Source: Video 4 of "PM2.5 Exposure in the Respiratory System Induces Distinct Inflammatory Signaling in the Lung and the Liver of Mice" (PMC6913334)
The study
The authors put fine particulate matter (PM2.5, diesel particulate; 200 µg in 25 µl) into the airways of mice through the trachea and study immune cells in the lung and the liver with intravital imaging, histology, electron microscopy, flow cytometry and gene expression.

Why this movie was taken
It shows the liver of living, anaesthetised LysM-GFP mice after PM2.5; a companion movie shows livers of mice given water. The liver was exteriorised, placed under a cover glass and imaged by two-photon microscopy (880 nm). Green: LysM-GFP, labelled as neutrophils. Red: 70 kDa Texas Red dextran injected into the blood, marking blood vessels. The legend explains no other colour. Left panel: 24 h after PM2.5; right panel: 48 h after. The printed clock runs from 00:00 to 25:00, apparently min:s. Scale bar 50 µm. The frames carry no treatment label; that comes from the caption and file order.

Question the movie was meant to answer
How many neutrophils are seen in the liver at 24 h and 48 h after PM2.5, and what are their shape and movement?

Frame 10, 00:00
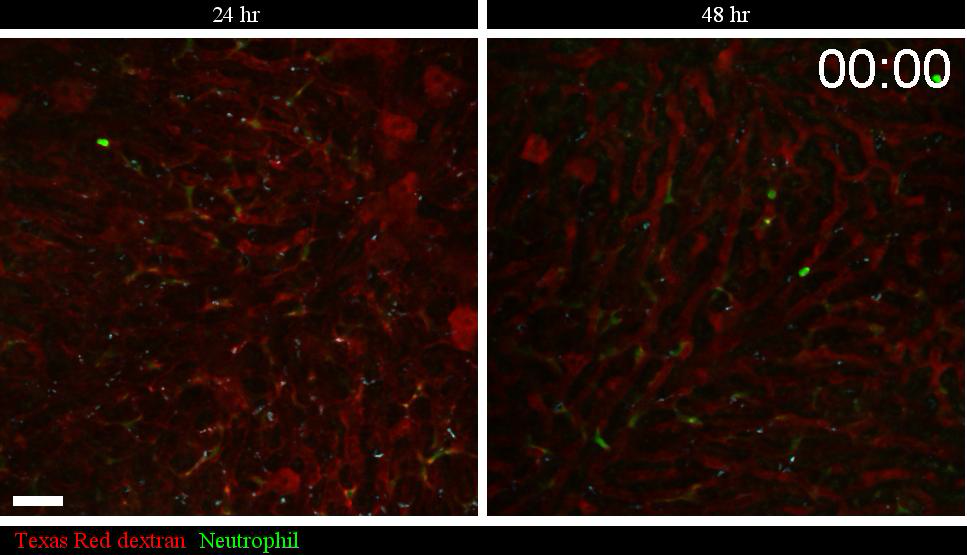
The liver filters blood through sinusoids, narrow capillaries lined by fenestrated endothelium that run between plates of hepatocytes. Here the dextran fills this branching network, more clearly resolved at 48 h, and the hepatocytes are the dark spaces between. Neutrophils normally pass through or pause briefly in these channels; in other liver injuries they adhere, crawl and accumulate. The movie asks whether particles given to the lung change that behaviour in a distant organ.

At this moment neutrophils are sparse. One bright, compact cell about 10 µm across stands out at 24 h, and about three at 48 h, one of them dimmer and perhaps deeper. Their round to oval outlines fit neutrophils that are not strongly polarised, but one frame cannot show whether they are arrested, crawling or in transit.

LysM also drives GFP, more weakly, in mononuclear cells, which other liver studies exclude by brightness (PMC5770890). The dimmer, branched cells along the sinusoids, some overlapping with dextran, are therefore probably Kupffer cells, which take dextran up from blood, and should not be counted as neutrophils. One short GFP-positive rod at 48 h, about as bright as the dim round cell, is harder to place.

Several rounded or polygonal, dextran-filled bodies roughly 25–35 µm wide, the size of hepatocytes, may be damaged hepatocytes that have let tracer in; similar bodies lie in the water-treated 24 h liver, so they are not specific to particles. The scattered pale specks also occur in water-treated livers; autofluorescent granules, such as vitamin A droplets, are possible, and nothing here identifies them as particles.

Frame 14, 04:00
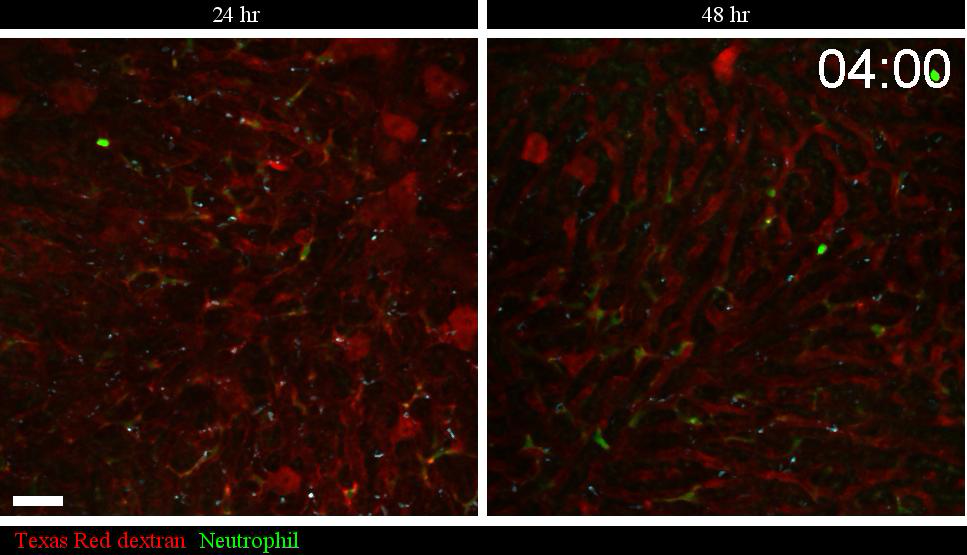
One neutrophil at 48 h is crawling. It moves about 28 µm in four minutes, roughly 6–10 µm each minute, along the line of a sinusoid, while the dimmer round cell nearby keeps its place. Sinusoidal blood would sweep a free cell away in seconds, so this cell is probably gripping the endothelium and driving itself by actin turnover. It tapers at 01:00 and is compact again by 04:00, as expected of a migrating cell that repeatedly extends and retracts.

The neutrophil at 24 h stays put and rounded, consistent with firm adhesion or physical trapping, and the 48 h cell near the field edge shifts only a few micrometres. No bright neutrophils join, so there is no sign of accumulation yet.

Several rounded dextran-filled bodies brighten, most clearly one at 48 h whose dextran signal about doubles by 04:00. This could be continued tracer entry into a damaged hepatocyte, though a slow change in depth could do the same, because other structures in both fields also come and go without sideways drift. The branched, probable Kupffer cells mostly hold their positions, and another comes into view near the 24 h neutrophil.

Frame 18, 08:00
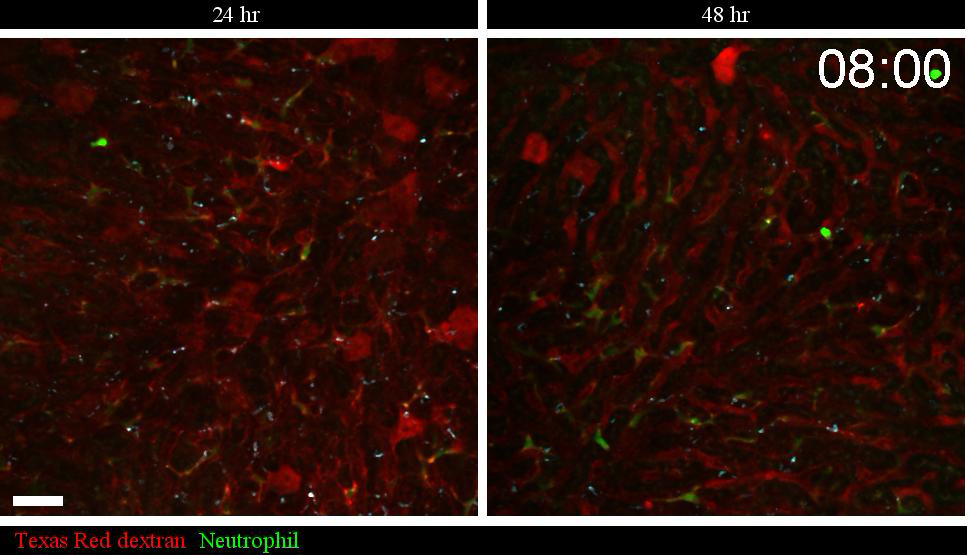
The crawling neutrophil at 48 h keeps migrating but more slowly, about 17 µm in four minutes, or 3–6 µm each minute. It becomes wedge-shaped at 05:00, stays elongated with a narrow rear through 07:00, then rounds up, as if repeatedly pushing its front forward and pulling in its tail while gripping the sinusoid wall. The neutrophil near the field edge stays in place and becomes rounder. The dim round cell fades, mostly between 04:00 and 06:00, while its bright neighbour stays sharp, so it probably moved out of the imaged plane.

The 24 h neutrophil starts to lengthen at 05:00 and extends a short, narrow process by 08:00 while its body barely moves. It is therefore not simply a passive, rounded cell; it is probably probing from a fixed attachment. No bright neutrophils arrive at either time.

The largest dextran-filled body at 48 h keeps brightening and widening. Small dextran-rich spots intensify too, one at the tip of a branched, probable Kupffer cell, which suggests uptake of tracer. Another rounded dextran-filled body emerges at 24 h, though a slow depth change could reveal it too.

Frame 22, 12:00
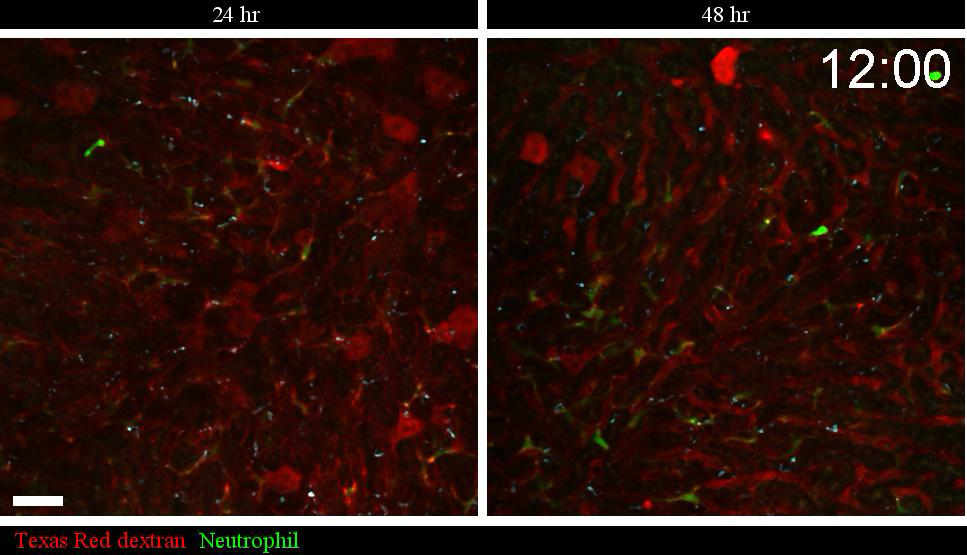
The 24 h neutrophil and the 48 h crawler have swapped behaviour. The 24 h cell, which had only a short process, now stretches into a thin dumbbell about 25 µm long. Its original end stays anchored and narrows while the far end swells, so cytoplasm is probably flowing into a new front. This supports probing from a fixed attachment, perhaps the start of crawling along or squeezing through a narrow sinusoid, though the rear has not let go.

The 48 h crawler has almost stalled, moving about 6 µm in four minutes, yet it changes from round to wedge-shaped by 10:00 and is elongated at 12:00. Its actin machinery is evidently still active, so it is pausing rather than inert. The neutrophil near the field edge stays in place. No bright neutrophil arrives, but a faint, rounded GFP-positive cell gradually comes into view about 50 µm from the crawler. It brightens without travelling, so it is probably becoming visible through a change in depth rather than arriving along a sinusoid.

At 48 h, the largest dextran-filled body loses its notch and looks fuller, and a small dextran spot appears beside it. Further tracer entry or uptake could explain both, but so could a small shift in depth.

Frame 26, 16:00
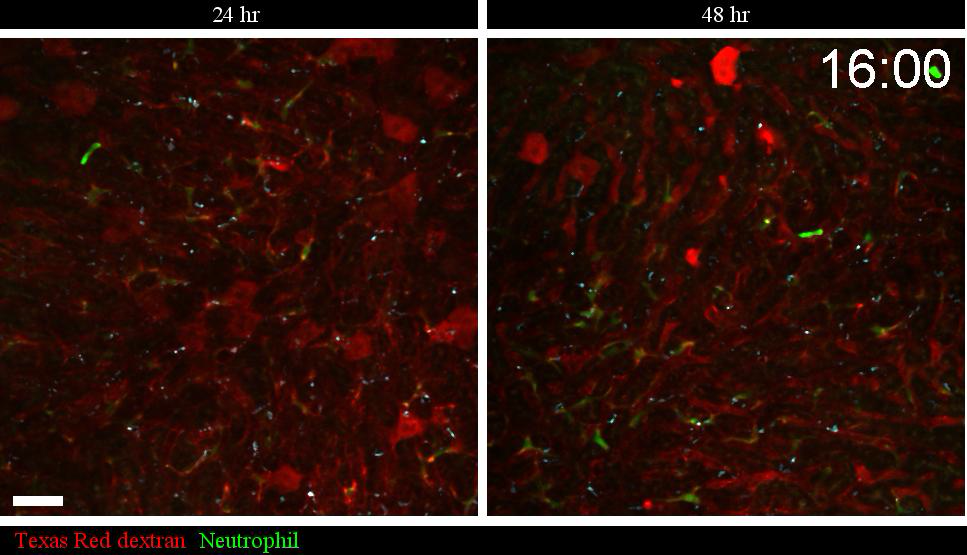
Both polarised neutrophils are now moving in the same way, front first and rear lagging. At 48 h the paused crawler starts again: from a wide rear it sends out a narrow front that advances about 12 µm, mostly after 14:00, along the edge of a dark hepatocyte area. Its rear moves only about 5 µm, so it stretches to a rod about 25 µm long. That supports pausing rather than arrest. The 24 h cell pushes its front about 9 µm while its rear follows by about 6 µm, so the old attachment is starting to yield and slow crawling has probably begun. The neutrophil near the field edge changes outline but stays within a few micrometres. No bright neutrophil joins; the faint rounded cell goes on brightening in place.

At 48 h a compact dextran-rich body about 14 µm wide appears by 13:00, is bright by 14:00 and then persists, while another nearby enlarges more gradually. They look small for whole hepatocytes. The compact body brightens nearly threefold in about two minutes with little change around it, which fits sudden dextran entry into a damaged cell or uptake by a Kupffer cell better than a slow drift in depth, though the cell itself could have moved into the plane.

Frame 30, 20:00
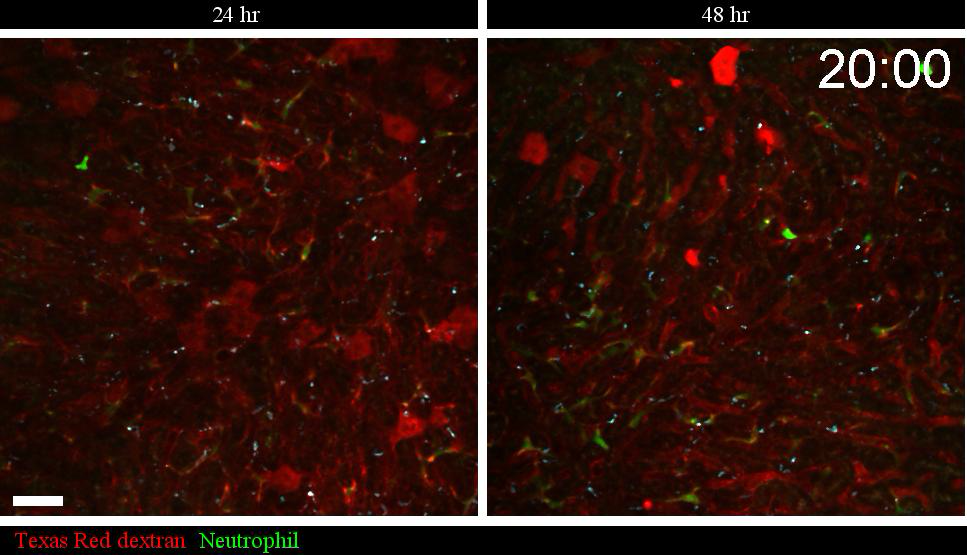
All three bright neutrophils are now moving, as the rears of the two stretched cells catch up with their fronts. At 48 h the crawler's front advances about 3–8 µm each minute, while its rear comes in by 6–7 µm each minute until 18:00 and then by roughly 12 µm by 19:00, turning the rod into a compact wedge that follows the bend around a dark hepatocyte area. In neutrophils, pulling in the rear depends on myosin contraction (PMC3808352), and rear adhesions must let go, though neither is labelled here.

The 24 h cell draws in its rear more gradually, by about 17 µm, while its front advances less and spreads. Its old attachment has released, which fits slow crawling. The neutrophil near the field edge shifts about 10 µm, mostly after 18:00, so it had been in a long pause, although the clock partly hides it.

No bright neutrophil arrives, although the faint rounded cell at 48 h brightens a little more in place. The largest dextran-filled body has levelled off, while a few smaller ones still grow: the labelled neutrophils are motile, but not accumulating.

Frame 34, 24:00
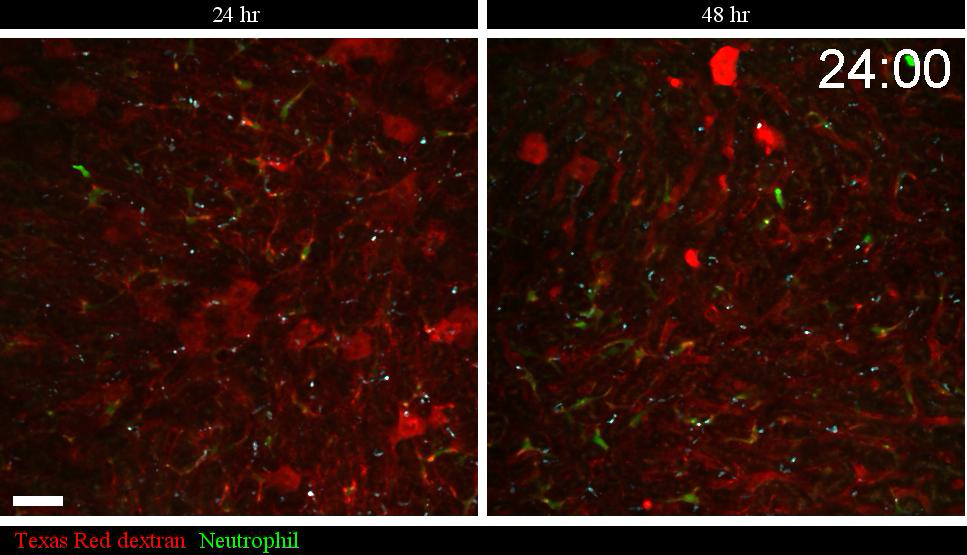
All three bright neutrophils keep migrating, and the 48 h crawler now makes its fastest run. It turns around the hepatocyte area and covers about 40 µm: slowly until 21:00, then 14–16 µm each minute until 23:00, before easing to about 4 µm. It stretches into a narrow-waisted dumbbell at 22:00, shortens at 23:00 and trails a thin tail at 24:00, so extension and rear retraction now alternate within a minute or two. It passes, without stopping, a stationary spot about 6 µm wide that is bright in both the GFP and dextran channels, perhaps part of a Kupffer cell or an autofluorescent granule.

The 24 h neutrophil carries several lobes until about 22:00, then resolves into one axis by 24:00 with little net travel. Competing protrusions, perhaps at a sinusoid branch, could explain this. The neutrophil near the field edge advances steadily, about 16 µm.

No bright neutrophil arrives. At 24 h several hepatocyte-sized bodies gain dextran signal, including a cluster that had been faint; tracer entry or a slow depth change could explain it. Neutrophils here are few, changeable in shape and intermittently motile; one field per time cannot establish a PM2.5 effect.

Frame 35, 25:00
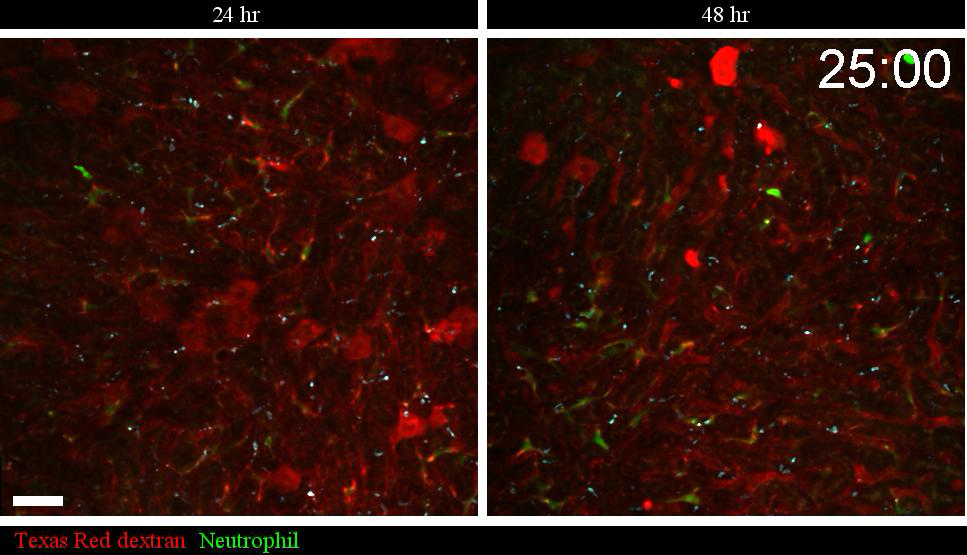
The 48 h crawler makes another sharp turn. At 24:00 it had a rounded front and a thin tail; by 25:00 it has pulled the tail in by roughly 10 µm and spread about as far sideways from its front, becoming a short wedge whose long axis has swung by about 65°. Its centre moves only about 6 µm, so the fast run has given way to reorientation. The front probably built a new actin-rich protrusion while myosin contraction drew in the rear, perhaps at a sinusoid branch.

The 24 h neutrophil stays thin and elongated and shifts by about 2 µm. The neutrophil near the field edge nearly stops, though the clock partly hides it. The dextran-filled bodies and probable Kupffer cells barely change within this minute.

The movie ends with one bright neutrophil at 24 h and two at 48 h, all changing shape and alternating pauses with crawling, and no clear recruitment. A third, rounded GFP-positive cell at 48 h is now about as bright as the dim round cell was at the start; it emerged in place, so it does not show a cell arriving by crawling. The water-treated 24 h liver holds more bright GFP-positive cells than this 24 h field, and some of them also crawl, so these fields alone show no increase caused by PM2.5.

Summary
Liver sinusoids carry slow blood between hepatocyte plates, and neutrophils can grip their walls and crawl rather than flow past. Here the few bright LysM-GFP neutrophils do this intermittently. At 48 h one crawls from the start, nearly stalls between 08:00 and 14:00, stretches into a rod about 25 µm long by 16:00, and pulls in its rear by 20:00. It then runs at up to 14–16 µm per minute before turning by 25:00, ending about 85 µm from its origin after a path of about 133 µm. The 24 h neutrophil stays anchored, begins to probe between 05:00 and 08:00, elongates, and releases its rear by 20:00, ending roughly 35 µm away. The 48 h neutrophil near the field edge pauses, then moves mainly after 18:00. A dim round cell fades by 08:00, and another emerges in place from about 08:00 to 25:00, both probably through changes in depth. Branched, probable Kupffer cells mostly stay put. Rounded bodies gain dextran, the largest at 48 h mainly before 16:00 and several at 24 h until the end, while dextran signal between the sinusoids rises. These cycles of protrusion and rear retraction probably reflect actin and myosin activity, which is unlabelled.

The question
Partly. At 24 h one bright neutrophil is present throughout; at 48 h there are two, plus one dimmer cell that is lost early and another that appears late. The dimmer cells, and a stationary GFP-positive rod, cannot be classified. The bright cells change from compact (00:00) to stretched (16:00, for two of them), lobed or wedge-shaped (20:00), and thin or wedge-shaped (25:00), alternating pauses with crawling. The frames therefore show shape and movement clearly, but only for three cells, with no clear accumulation within 25 minutes. The water-treated fields do not contain fewer or less active cells overall: at 24 h about four clear GFP-positive cells are present at the start, and an elongated one crawls about 40 µm in 12 minutes; at 48 h a bright round cell hardly moves. One field per time and treatment, each a thin optical section, cannot establish a PM2.5 effect or a difference between 24 h and 48 h.

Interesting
1. The 48 h crawler doubles back, skirts a hepatocyte area and ends within a few micrometres of where the dim round cell sat at 00:00. It could be following a local adhesive or chemical cue, or simply the sinusoid network. Confidence: high for the route, low for a cue. Test: track many cells in three dimensions with CD44 or integrin blockade, since neutrophil trafficking into inflamed liver depends partly on CD44 binding hyaluronan or mostly on integrins, according to the type of inflammation (PMC8546592).

2. Dextran-filled bodies brighten in both fields. The largest at 48 h more than triples its signal by 16:00, and a compact one about 14 µm wide lights up within about two minutes around 13:00. Damaged hepatocytes or phagocytic uptake are possible; so is imaging injury or, for the slower ones, a depth shift. Similar bodies are already present in the water-treated 24 h liver, so they may reflect preparation or imaging rather than PM2.5. Confidence: high that signal rises, low on cause. Test: z-stacks with a membrane-impermeant death dye and F4/80 labelling in both treatments.

3. The sinusoids lose contrast because the signal between them rises, roughly doubling at 48 h and rising by a third or more at 24 h, while the sinusoids themselves hold steady. The water-treated 24 h liver changes little, and in the water-treated 48 h liver the sinusoids dim by more than half while the parenchyma stays dark. Tracer leakage or uptake could explain the rise, as could a slow depth change, autofluorescence or tissue swelling. Confidence: high for the rise, low on cause. Test: fixed-depth stacks with re-injected dextran and an undyed liver.

